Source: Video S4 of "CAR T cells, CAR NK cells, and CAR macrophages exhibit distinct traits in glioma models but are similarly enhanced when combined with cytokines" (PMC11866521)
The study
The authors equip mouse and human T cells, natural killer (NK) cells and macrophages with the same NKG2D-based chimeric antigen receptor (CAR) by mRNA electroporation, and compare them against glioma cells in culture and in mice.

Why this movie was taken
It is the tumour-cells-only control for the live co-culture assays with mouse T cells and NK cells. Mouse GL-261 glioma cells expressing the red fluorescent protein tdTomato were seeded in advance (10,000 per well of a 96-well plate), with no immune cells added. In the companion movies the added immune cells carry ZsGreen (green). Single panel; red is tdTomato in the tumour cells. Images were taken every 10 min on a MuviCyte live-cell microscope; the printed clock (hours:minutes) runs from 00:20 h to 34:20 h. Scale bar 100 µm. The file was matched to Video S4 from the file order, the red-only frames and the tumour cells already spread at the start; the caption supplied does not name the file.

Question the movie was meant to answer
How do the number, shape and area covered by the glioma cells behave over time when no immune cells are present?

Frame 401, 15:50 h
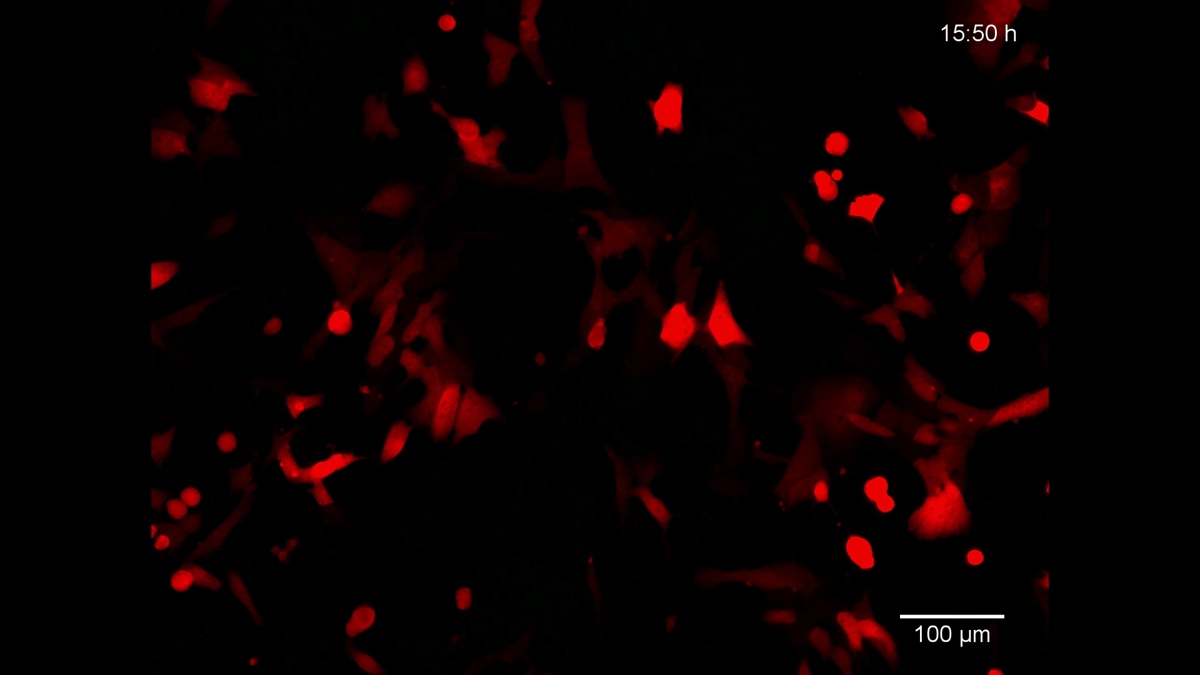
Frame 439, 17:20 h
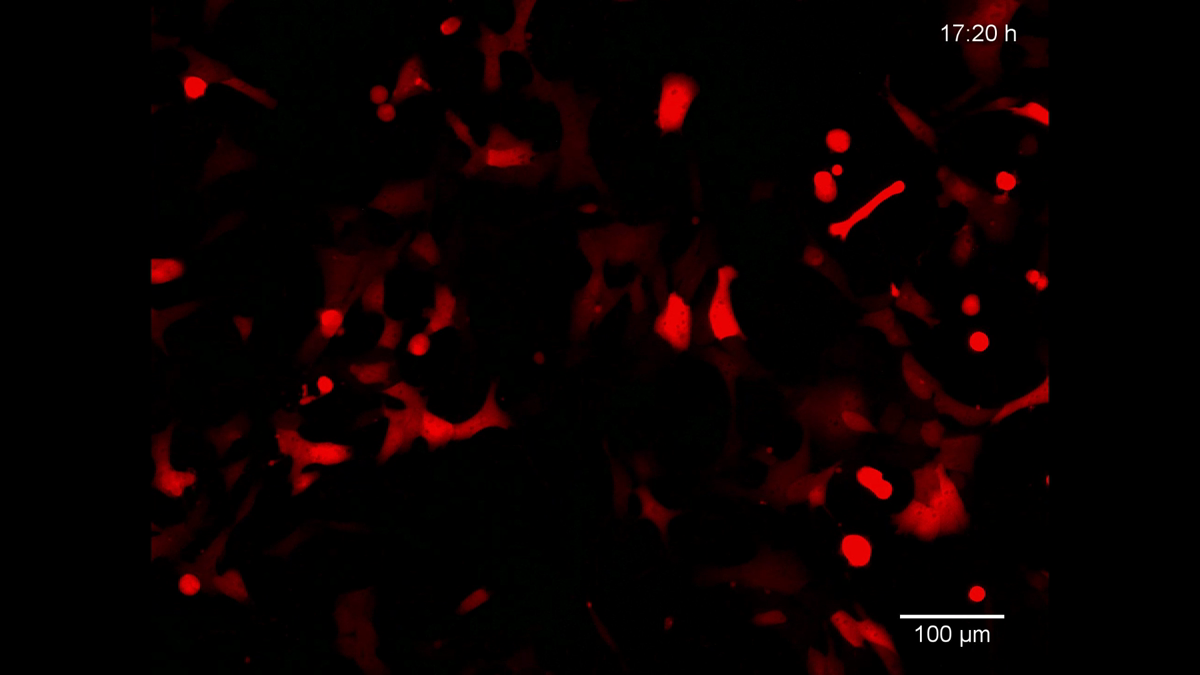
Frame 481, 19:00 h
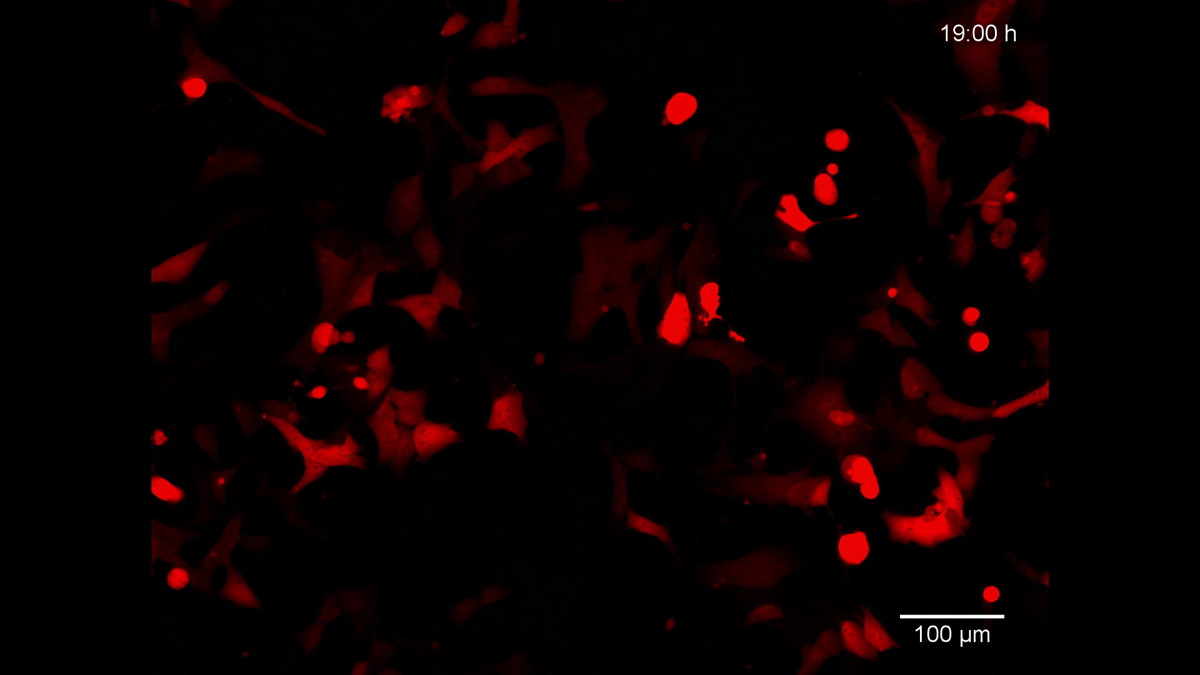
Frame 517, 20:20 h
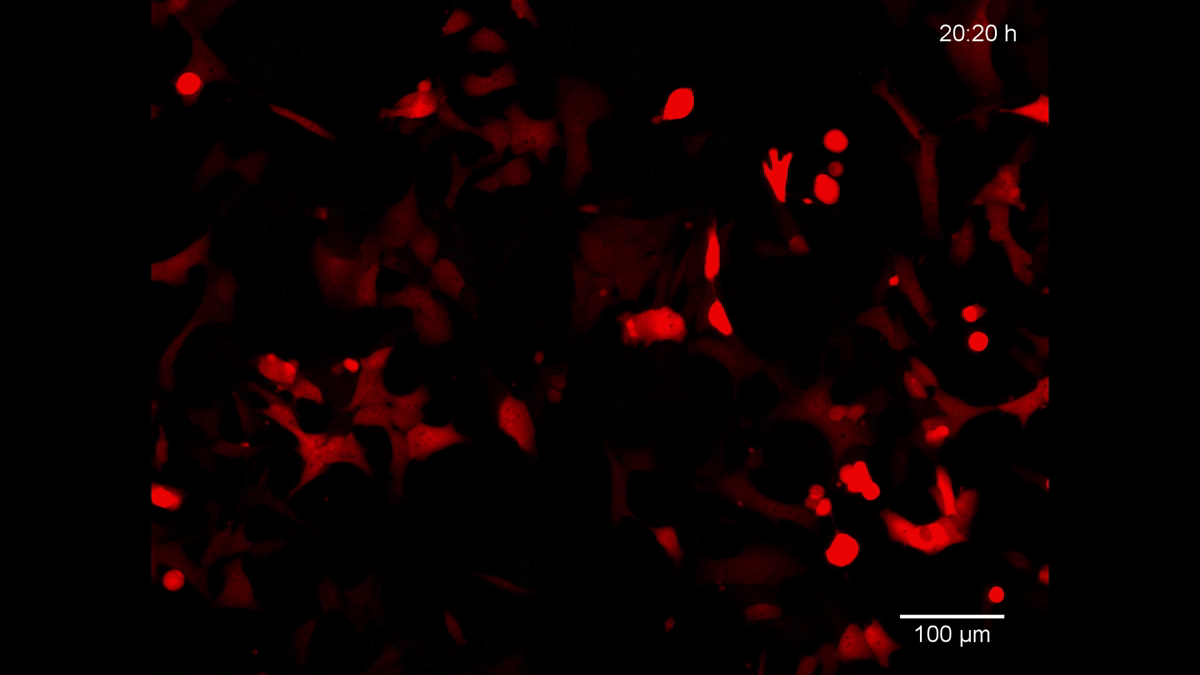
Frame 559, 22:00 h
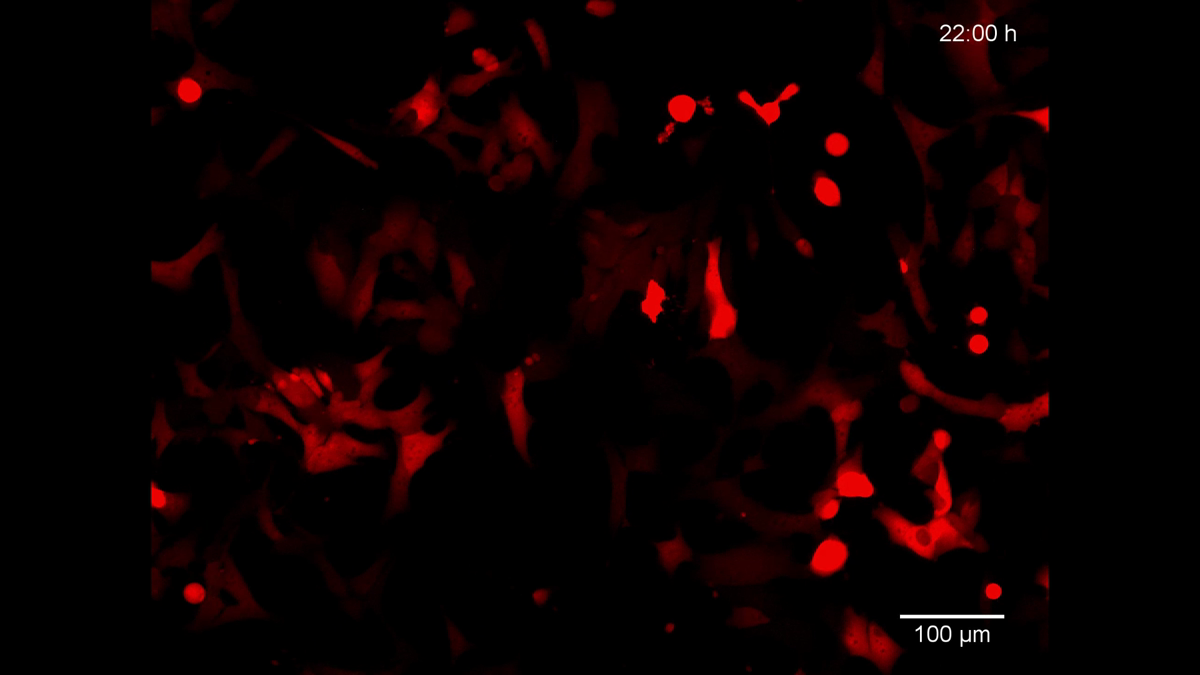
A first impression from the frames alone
A bright cell leaves a cytoplasmic fragment on a dim neighbour, and it persists for about 18 h. Seen: when the bright spindle recoiled at about 15:50 it left a bright stub on the dim neighbour. The stub became a compact dot and appears to stay at the tip or edge of that dim cell through 22:00, 27:40 and 34:20, while the dim cell changes shape. The dim cell does not visibly brighten. Inference: the fragment probably resealed as a cytoplast or was engulfed without its contents mixing, so tumour cells can exchange packets of tdTomato without immune cells. Established: DsRed-derived proteins resist lysosomal degradation fairly well, so long persistence does not prove a living fragment. This matters because small tdTomato objects in the CAR wells could be read as debris from killing.

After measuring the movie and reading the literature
Tumour cell leaves a fragment its neighbour carries
In one event seen with no immune cells present, a retracting bright glioma cell left a piece of its tail, less than about 12 micrometres long, on a dimmer tumour cell, and that piece was carried along with dim-cell material for the remaining 19 hours of the movie without clear fading.

This is one event. What the movie cannot test comes first: it has one colour, one plane and a saturated dot, so sealing, position outside or inside the cell, and transfer of contents are all inferred.

In the tumour-only well a bright GL-261 cell sat end to end against a dimmer one for several hours. Its tail thinned and the thick connection was lost between about 14:50 and 15:10, somewhat before the 15:50 quoted; by 16:30 the body was nearly 80 µm away. The end of the tail stayed on the dim cell, first as a tapered stub, then by about 18:00 as a compact dot.

The dot is one object. It was followed at all 115 time points to the end, and an unseeded linker recovered it too. It travelled 66 µm against a field drift of about 4 px. With the dot masked and stage jumps removed, its steps match those of the surrounding cell material (0.88 and 0.97), while distant cells gave 0.34 or less. About half of its surroundings were cell material throughout, so it rode at an edge. For about 11 h the host is clearly the original dim cell; from frame 681 the dot lies where that cell meets a second one.

Its apparent area was stable, but integrated signal rose and fell by about a quarter. The host dimmed at first. The annulus round the dot later rose from 40 to 60-68, returning to its starting level, as the second cell arrived. This gives no sign of mixing, but is not a clean test late on.

The best reading is a torn tail fragment that resealed and stuck to its neighbour. Engulfment remains possible. Carriage is not proof of a living fragment: two of three other long-lived dots in the same movie also moved with cells and had no seen tail origin; the third did not.

It is rare. Of 52 small pieces split from bright objects in this movie, only this one was followed beyond 5 h. One mock T-cell movie has a probable second case, complicated by T-cell contact; the other three movies were uninformative.

The paper uses these movies for confluence curves and reports nothing on fragments. The nearest published process is the migrasome, which is smaller and can be engulfed by neighbours. Only size, duration and setting are left as new, after limited searches. The practical caution is modest: a small red object on a tumour cell need not mean immune killing.

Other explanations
1. Engulfed, in a vacuole (trogocytosis-like): 0.22. For: tight co-movement, long persistence, tdTomato resists lysosomal breakdown (established knowledge). Against: about half exposed at the edge, no inward movement, no shrinkage.
2. Non-living residue that simply sticks: 0.08. For: in the same movie 2 of 3 other long-lived dots also move with neighbouring cells (r 0.87/0.82 and 0.93/0.86), and neither has a seen tail origin, so carriage does not need a living fragment; the third does not (0.11/0.12). Against: origin as a bright tail, and shape changes, although pulling by neighbours could cause these.
3. Still tethered to the parent: cannot be excluded until about 18:30; 0.03 afterwards.
4. Different object, fixed to the plastic, or the host's own bright region: about 0.02 together. No gap in the track, 66 µm travel against 4 px drift, visible origin.
5. Saturation, compression and repeated frames cannot create the track but prevent volume and slow-loss measurement.

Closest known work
Nearest, opened: PMC11473597 (migrasome review): structures at tips or junctions of retraction fibres, 0.5-3 µm, detach and can be engulfed by neighbours, which receive the contents. Same: left by a retracting cell. Left as new: a larger (up to about 7 x 10 µm, inflated by saturation) tail piece on a glioma neighbour, followed for 19 h, in 1 event.
PMC10826056 (opened in part): human glioblastoma lines make retraction fibres and migrasomes; no carriage of a fragment by a neighbour in the passages read.
PMC6781437 (opened in part): Eph/ephrin trogocytosis as cells disengage, including retracting tails in the Xenopus gastrula; small internalised membrane clusters, unlike ours.
PMC5836524 (opened in part): ephrin trans-endocytosis and repulsion in Co115 colorectal cells.
PMC12294004 (opened in part): review of contact-dependent transfer between tumour cells.
PMC10765531 and PMC5674152: abstract openings only.
From memory, not tested: tail ripping in migrating fibroblasts; motile cytoplasts shed by melanoma cells in lung.

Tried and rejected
Integrated brightness as proof of no loss: rejected, saturated and variable. First reference-cell track failed from a wrong seed, redone. Timing the last thread: too near compression noise. Other main-movie dots as repeats of the mechanism: rejected, the dot followed from frame 445 arrives already a dot, and one of three shows no measured co-movement. My earlier statement that all these dots ride on cells is narrowed to 2 of 3. All 17 long mmc3 tracks as repeats: rejected, most lack a visible tail origin. One control run crashed part-way and the rest was completed in a check.

